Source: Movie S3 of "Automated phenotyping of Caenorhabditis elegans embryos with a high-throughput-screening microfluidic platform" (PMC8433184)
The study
The authors extract C. elegans embryos from gravid adults by bleaching, load them into a transparent PDMS chip with eight parallel lanes of 100 small traps ("embryo incubators"), perfuse them with test solutions, and film them. A script using a neural network and frame-to-frame pixel differences scores each incubator.

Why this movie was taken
It is an example of the raw recordings the script classifies. It shows one stage position with six incubators stacked in a column, each a small cup with a narrow gate. Incubators can hold an embryo, be empty, or catch debris left by bleaching. Imaging is brightfield only (×20 objective), with no fluorescent marker. A gentle flow (42 nL/s in the protocol) keeps embryos in place. Brightfield-only studies were imaged every 5 min, which fits the 145 frames here; the printed clock runs from 0 to 12 h. Scale bar 0.1 mm. The strain (probably wild-type N2) and the solution are not stated for this movie.

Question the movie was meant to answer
What happens to the contents of each incubator over 12 h, and when does anything change?

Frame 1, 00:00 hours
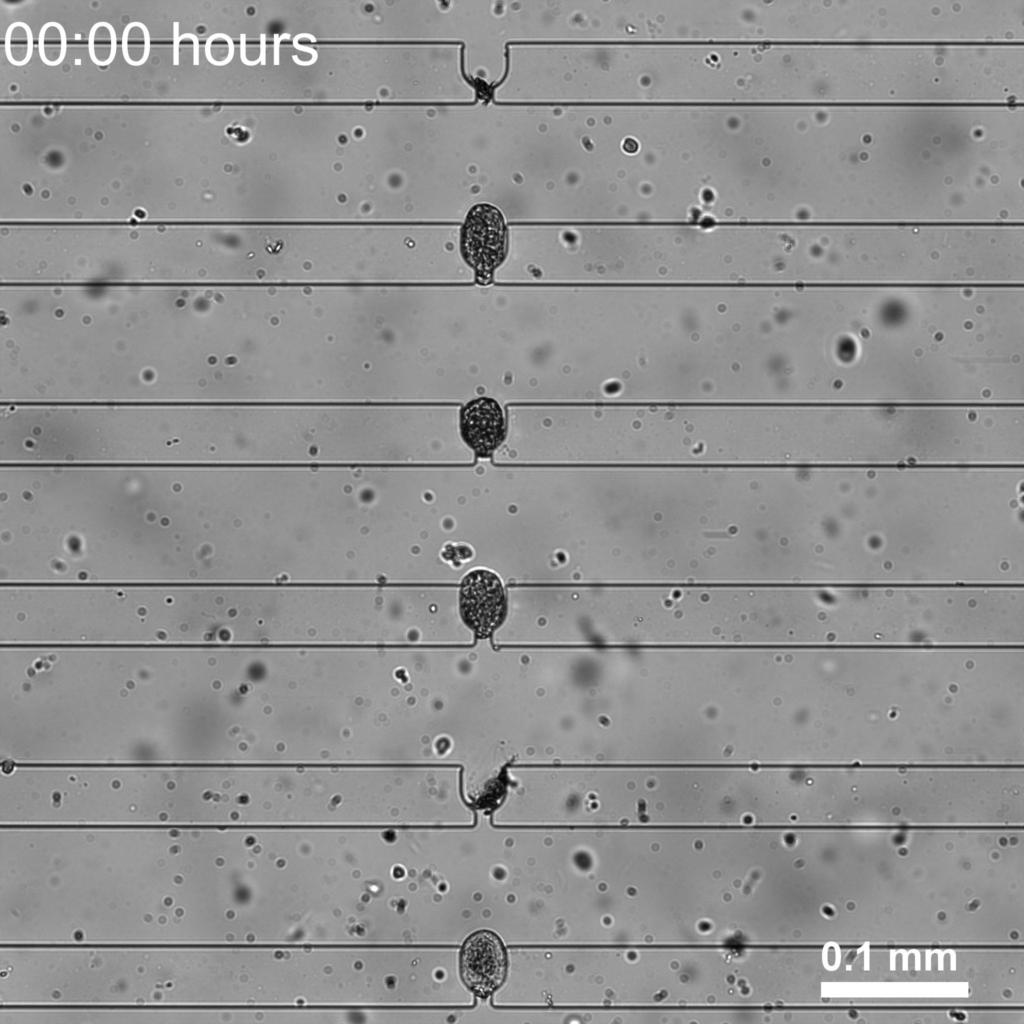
Three *C. elegans* embryos sit in the second, third and fourth incubators, and the bottom one holds a fourth shelled, egg-like body. The movie's legend counts only three embryos, so the bottom body may not be viable. The top and fifth hold irregular dark remnants, probably cuticle or tissue left by bleaching, which serve as non-living comparisons. Each embryo is a closed system: a chitin-containing eggshell and an inner permeability barrier protect it from bleach and most solutes, and maternal yolk fuels development, so it needs little from the flow besides oxygen. From other work, cleavage and gastrulation give way to elongation, in which epidermal actomyosin squeezes the ball of cells into a worm. Muscle contraction joins in shortly before twofold length (PMC11189629), and hatching follows about 14 h after fertilization (PMC9448323). The movie asks which embryos make that passage, and when.

The three embryos are compact and densely granular, roughly 30 µm wide, with no folded worm visible, so they look pre-elongation. The contrast comes from yolk and lipid granules, and individual cells cannot be counted. Embryos taken from gravid adults are not synchronized, so their timing may differ. The bottom body looks different, with a pale rim around its granular mass and a bright, refractile plug at its gate end. The second embryo's granular body continues into the narrow gate within a smooth outline, probably its own end pressed in by the flow. Bleaching is known to degrade the stiff chitin layer (PMC7196560), which would make such a shell easier to deform.

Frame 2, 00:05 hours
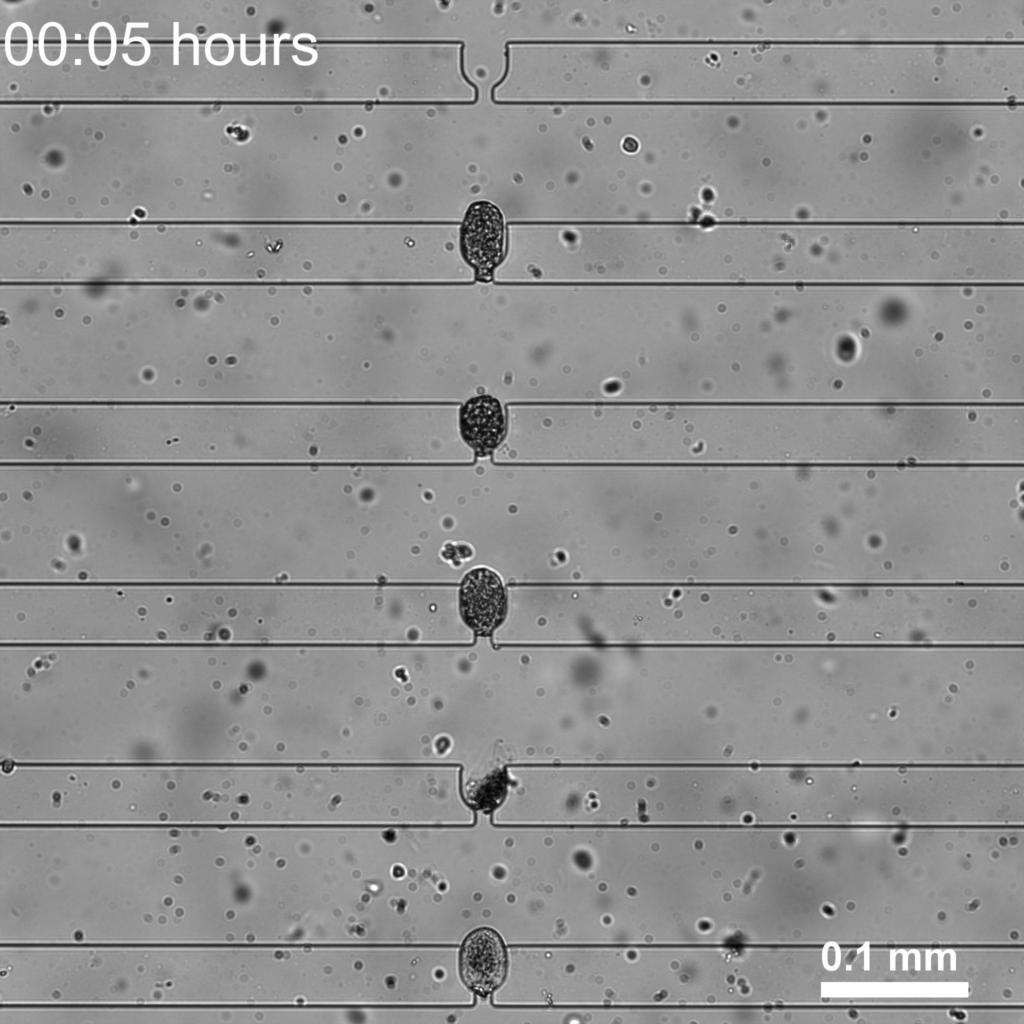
The three embryos and the bottom egg-like body hold their place and overall form while the non-living remnants yield to the flow. The top incubator has lost its dark clump within five minutes, most likely pulled through the gate. The remnant in the fifth has repacked into a broader mass, with a faint, frayed strand trailing out of the cup. Both changes fit soft, broken tissue being pushed about passively, so movement alone is not a sign of life here. The shelled bodies resist the same flow, probably because even a bleached chitin-containing shell holds them together against the cup wall.

Inside the shells, the granule patterns differ in detail in all four bodies, most strongly in the second embryo and least in the bottom body. Dividing or shifting cells carry yolk granules with them, but settling in the cup could look the same, so this does not yet show that they are developing. None has begun visible elongation, and five minutes is short for that. The second embryo's end still fills its gate without growing further, which gives no sign of leakage.

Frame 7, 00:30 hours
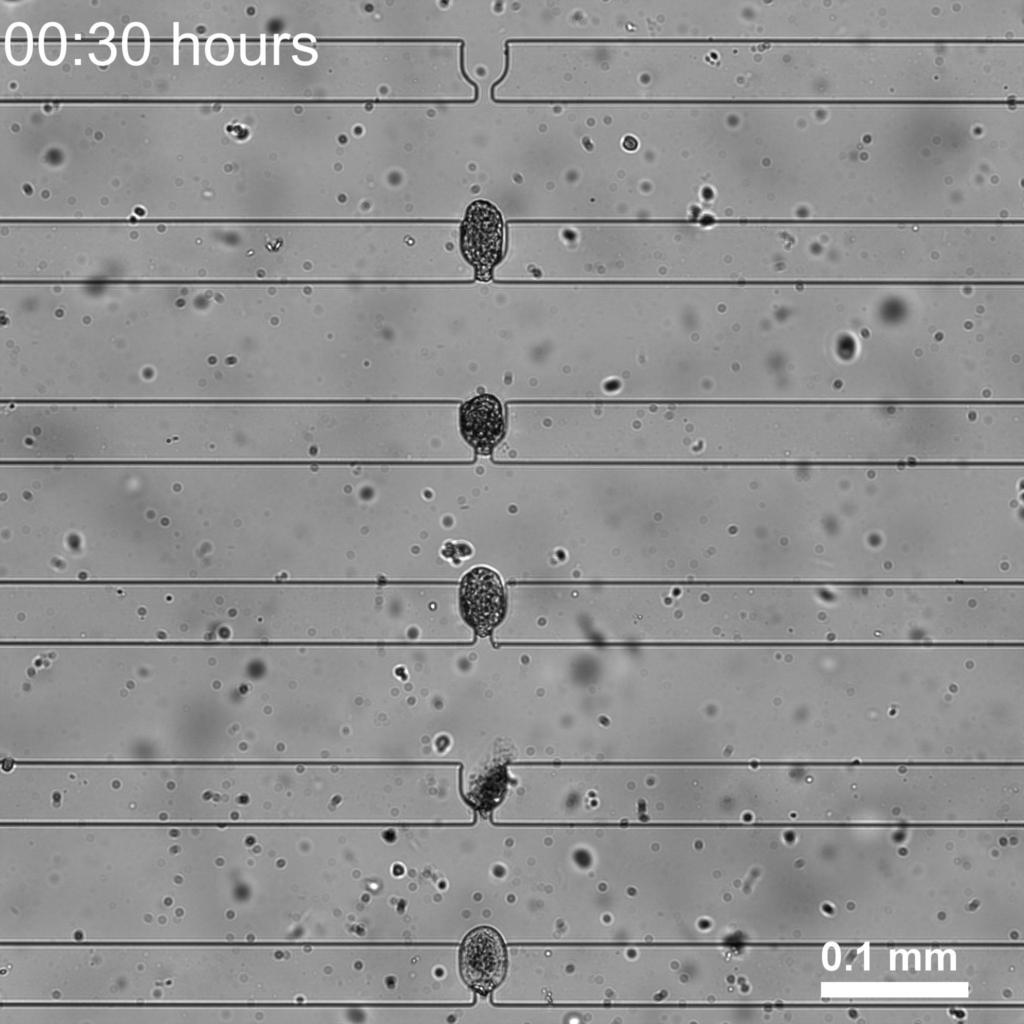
The second, third and fourth embryos are probably in the phase where cells divide and rearrange without changing the overall body shape. All three keep their outlines, with no fold or elongation, while their yolk-granule texture is reworked in every five-minute step. In other *C. elegans* work, early blastomeres divide every 10–20 minutes or so at room temperature, enough time for cleavage or inward cell movements to redistribute yolk. No division is resolved, however.

The bottom body behaves differently. Its granules shift until about 00:15 and then stop, so from 00:20 its pattern is almost identical from frame to frame. Since it shares the same image, focus and drift cannot explain the changes in the other three, which are therefore probably alive. The bottom body has probably stopped developing or was already dead, its early shifts being passive settling.

The second embryo's end stays in its gate without leaking. The remnant in the fifth incubator loosens into a granular fringe at the mouth, and from 00:15 thin strands hang into its gate, as expected of tissue with no intact shell. Those strands show that the flow draws loose material toward the gate, which supports that route for the lost top clump.

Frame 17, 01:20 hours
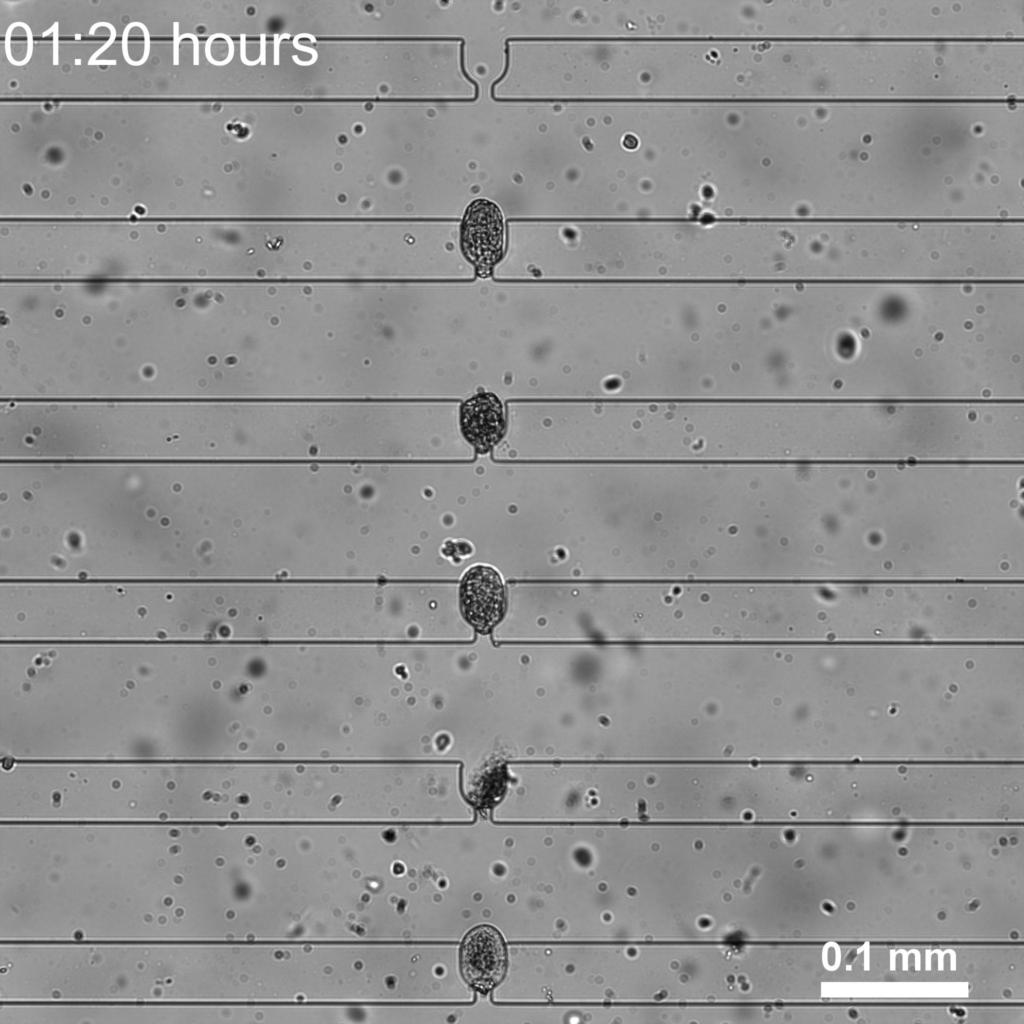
The second, third and fourth embryos probably remain in the phase before elongation, when cells divide and rearrange within a nearly fixed outline. All three keep their shape over these 50 minutes and none shows a fold. In other *C. elegans* work, an embryo goes from comma stage to about twofold in roughly an hour at room temperature, so one already elongating should have changed visibly.

Yolk granules keep shifting inside these three shells. The second embryo's texture becomes somewhat finer and more even, as might happen when cleavage splits the yolk among smaller cells, and its pattern also changes less from frame to frame than at the start. The third embryo's granules are reworked as fast as its siblings', so it is probably alive too, although no stage transition is clear. The bottom body's granular core and paler margin stay fixed throughout, which fits arrest or death rather than living tissue layers.

The second embryo's end stays pressed into its gate. The shell-less remnant only rearranges its loose fringe, with no organized change.

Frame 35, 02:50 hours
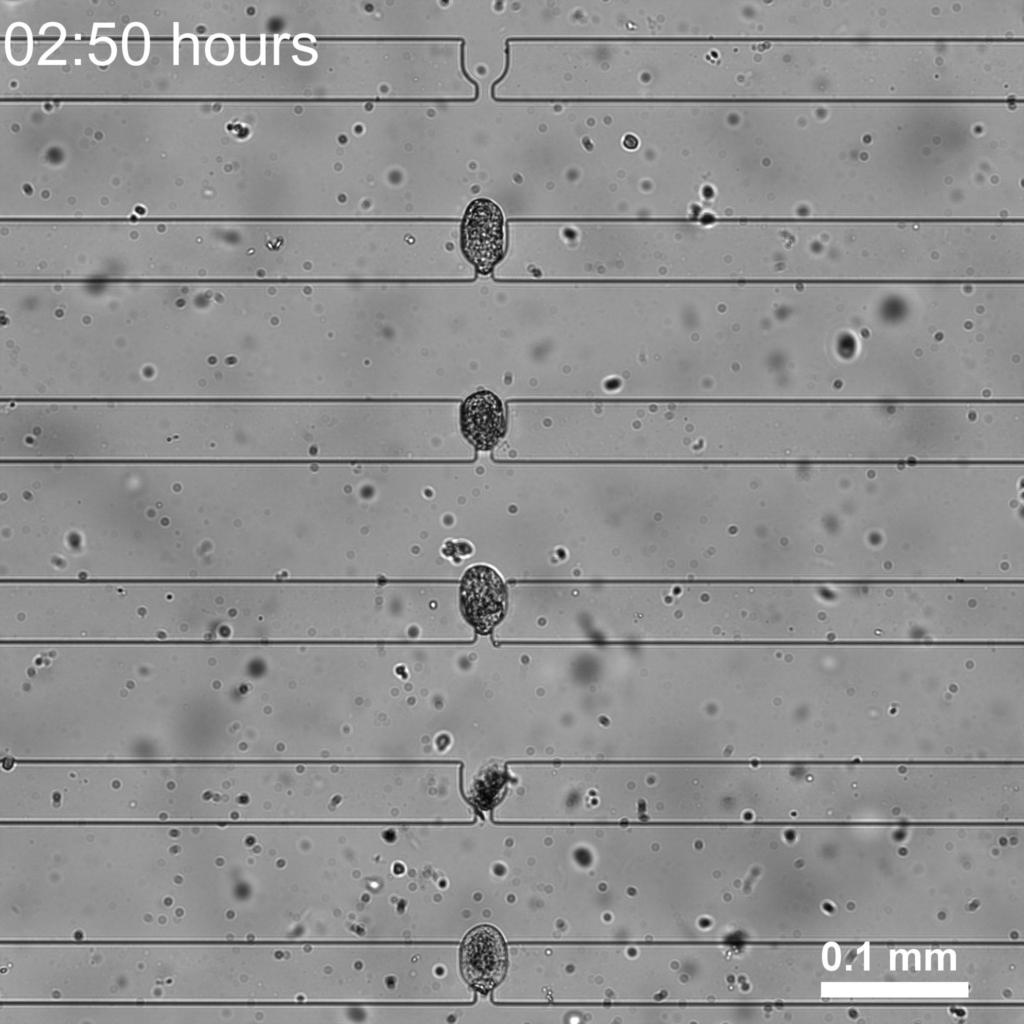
The fourth embryo is probably starting morphogenesis. Its yolk texture is even at first, then from about 02:25 a dark, oblique cleft forms at one flank and sets off a paler lobe at the gate end, while the outline stays oval. The cleft persists in every frame to 02:50, which fits the indentation of the comma stage better than a passing granule pattern, though no elongated tail is resolved.

The second embryo keeps its body size while its tip withdraws partly from the gate between about 01:25 and 02:05. The tip tapers smoothly into the body, so this is the embryo's own end rather than leaked or loose material. The third embryo's granules keep being reworked within an unchanged outline, as expected of a living embryo at an earlier stage. The bottom body's pattern does not change at all, so its dark core is not compacting.

The flow pulls the shell-less remnant apart. Strands stretch right through its gate by 01:45 and are gone five minutes later, then around 02:25 the fringe shrinks and the mass slumps toward the gate. This makes exit through the gate likely for the lost top clump too.

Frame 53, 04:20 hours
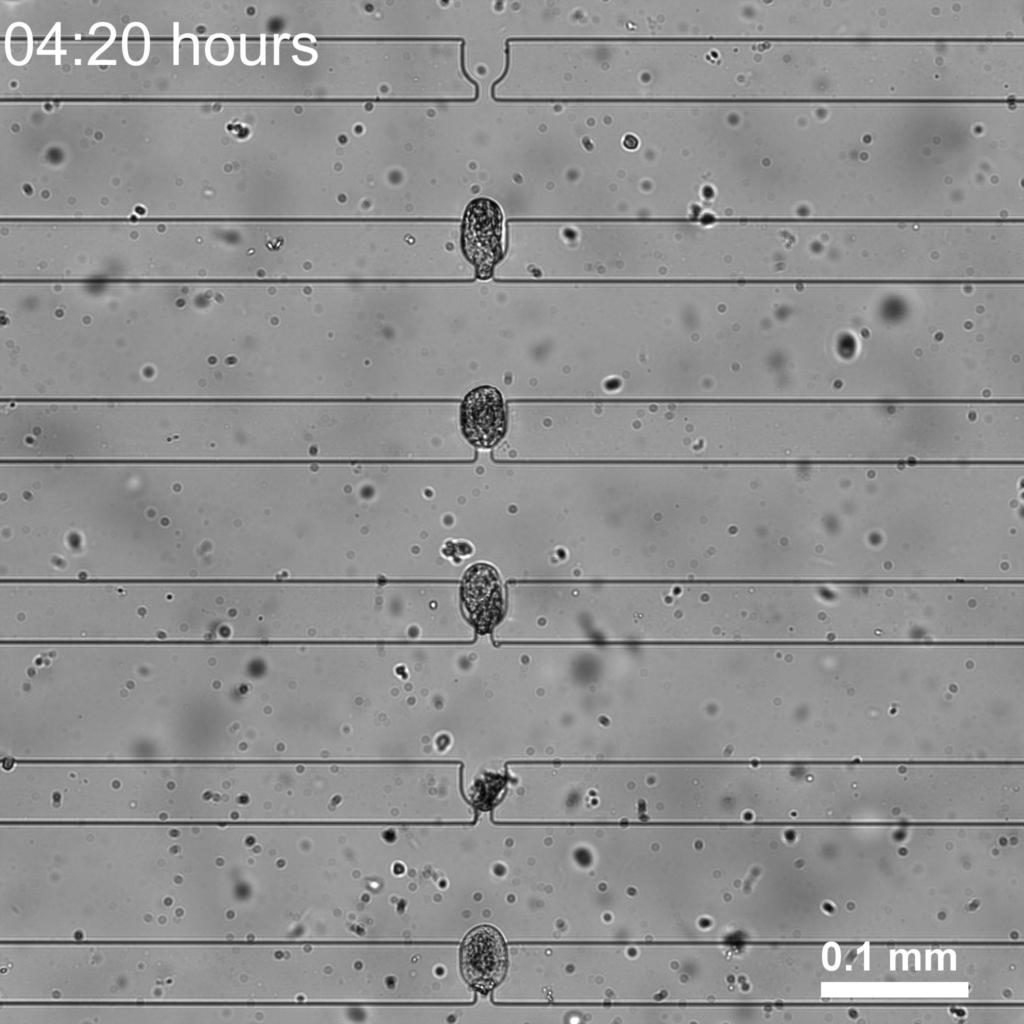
The fourth and second embryos are both in morphogenesis, probably with the epidermis squeezing the body into a worm, and the fourth is ahead. Its flank cleft near the gate end persists to about 03:35. Then its contents are reworked almost completely in successive frames from 03:40, and by 03:55 the granular body is narrower, with pale gaps along both flanks. That speed suggests the body has begun to turn or twitch inside its shell.

The second embryo forms a shallow dent in one flank by about 03:00 and a clear notch by 03:20, near the end away from the gate. By 04:20 its body is narrower, with a pale gap along that side. This resembles the comma-stage indentation and early elongation known from other work. Its other end pushes deeper into the gate again after 04:00, perhaps because the body is lengthening.

The third embryo lengthens slightly, and from about 03:20 a darker central column appears between paler flanks, possibly the yolk-rich gut primordium inside outer tissues, although a turn within the cup could contribute. The bottom body is still unchanged, so arrest or death is likely. The shell-less remnant merely repacks.

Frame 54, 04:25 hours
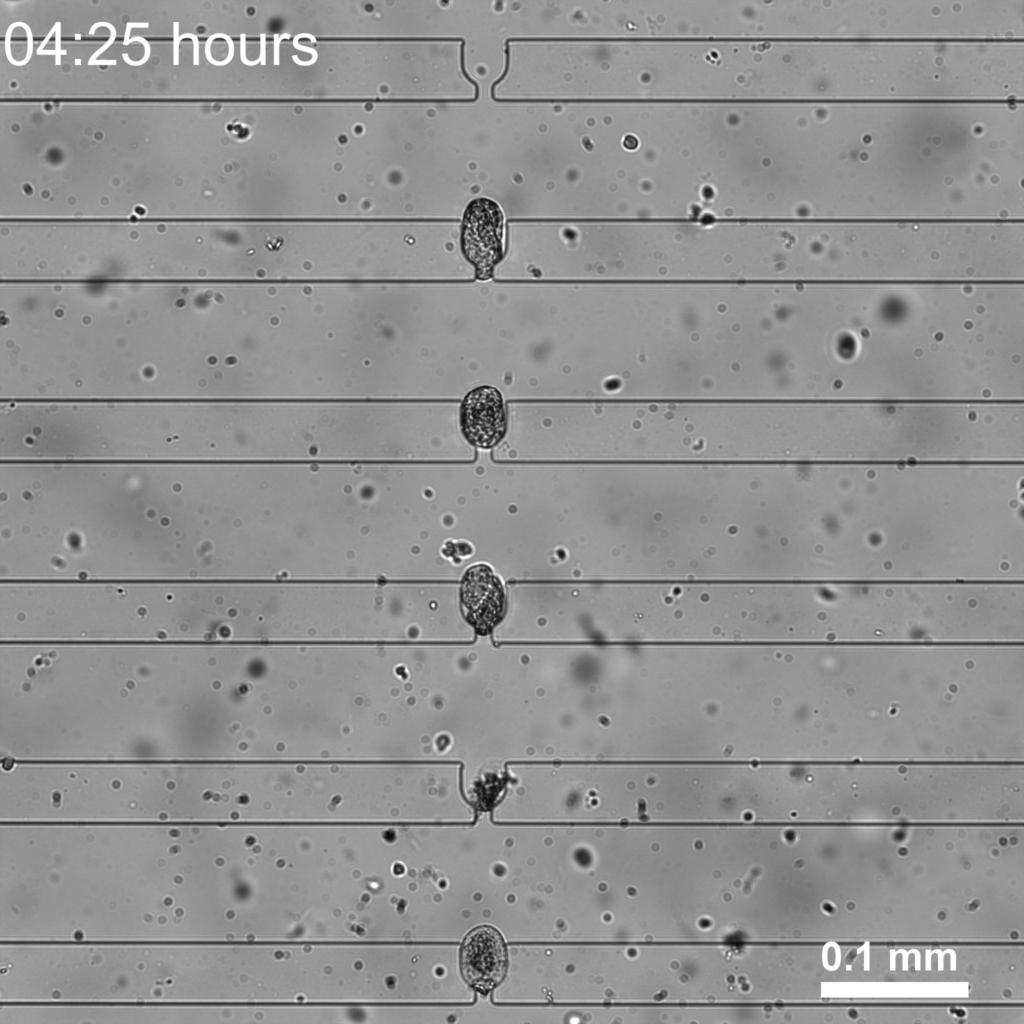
The fourth embryo is probably a folded, elongating worm whose body is turning inside its shell. At 04:20 a faint boundary curves along one flank toward the gate. Five minutes later a pale oblique cleft crosses the middle of the body, separating a lighter region from a darker, coarsely granular lobe at the gate end, while the shell keeps its oval shape and place. The cleft is probably the gap between two body segments folded against each other. Epidermal squeezing usually takes tens of minutes to reshape the embryo this much, so the sudden change more likely reflects rolling or twitching, continuing the fast reworking seen since about 03:40. In other work muscle contraction sets in at about 1.7- to 1.8-fold length (PMC11189629). Five-minute sampling cannot separate muscle contraction from a passive turn.

The second embryo keeps its narrowed body and pale flank gap, though its granules now shift faster than before, and the third keeps its darker centre. The bottom body remains unchanged, and the shell-less remnant only repacks.

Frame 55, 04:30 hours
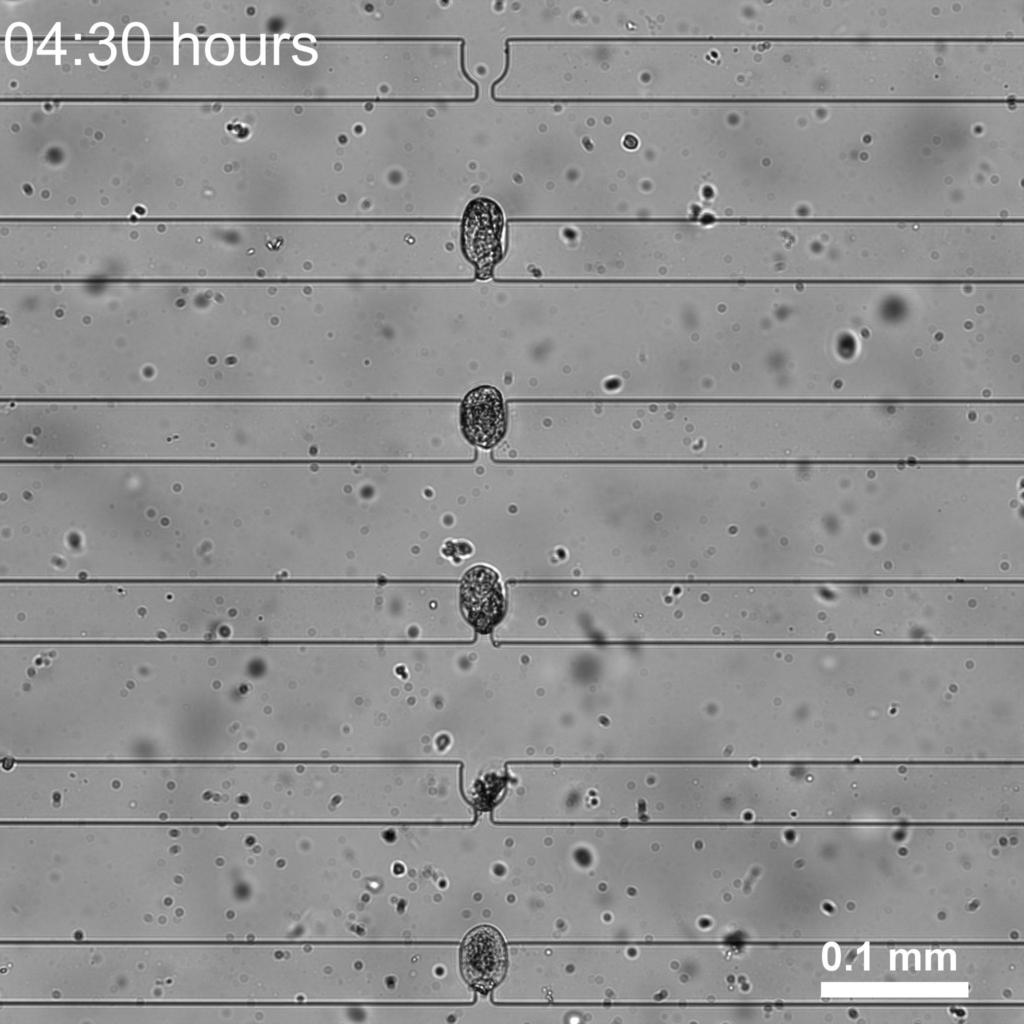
The fourth embryo is probably moving its own muscles inside the shell. The oblique cleft seen five minutes ago is gone. Its coarse pattern is now redistributed, with a pale indentation at the flank near the mouth and darker material along that side, while the shell stays put. Rearrangement in frame after frame fits repeated twitching or rolling better than a passive turn, although frames five minutes apart cannot show a contraction.

The second embryo may be reaching the same stage. Pale lines now run lengthwise through its body and slant near the gate, probably boundaries between folded body parts, while the gap along its flank persists. Its first dent appeared about an hour and a half ago. In other *C. elegans* work the first muscle contraction comes at about 430 min after fertilization (PMC9448323), soon after early elongation begins, so twitching is plausible here.

The third embryo's granules shift without a fold. The bottom body and the shell-less remnant hardly change, so the flow alone is unlikely to explain the rearrangements.

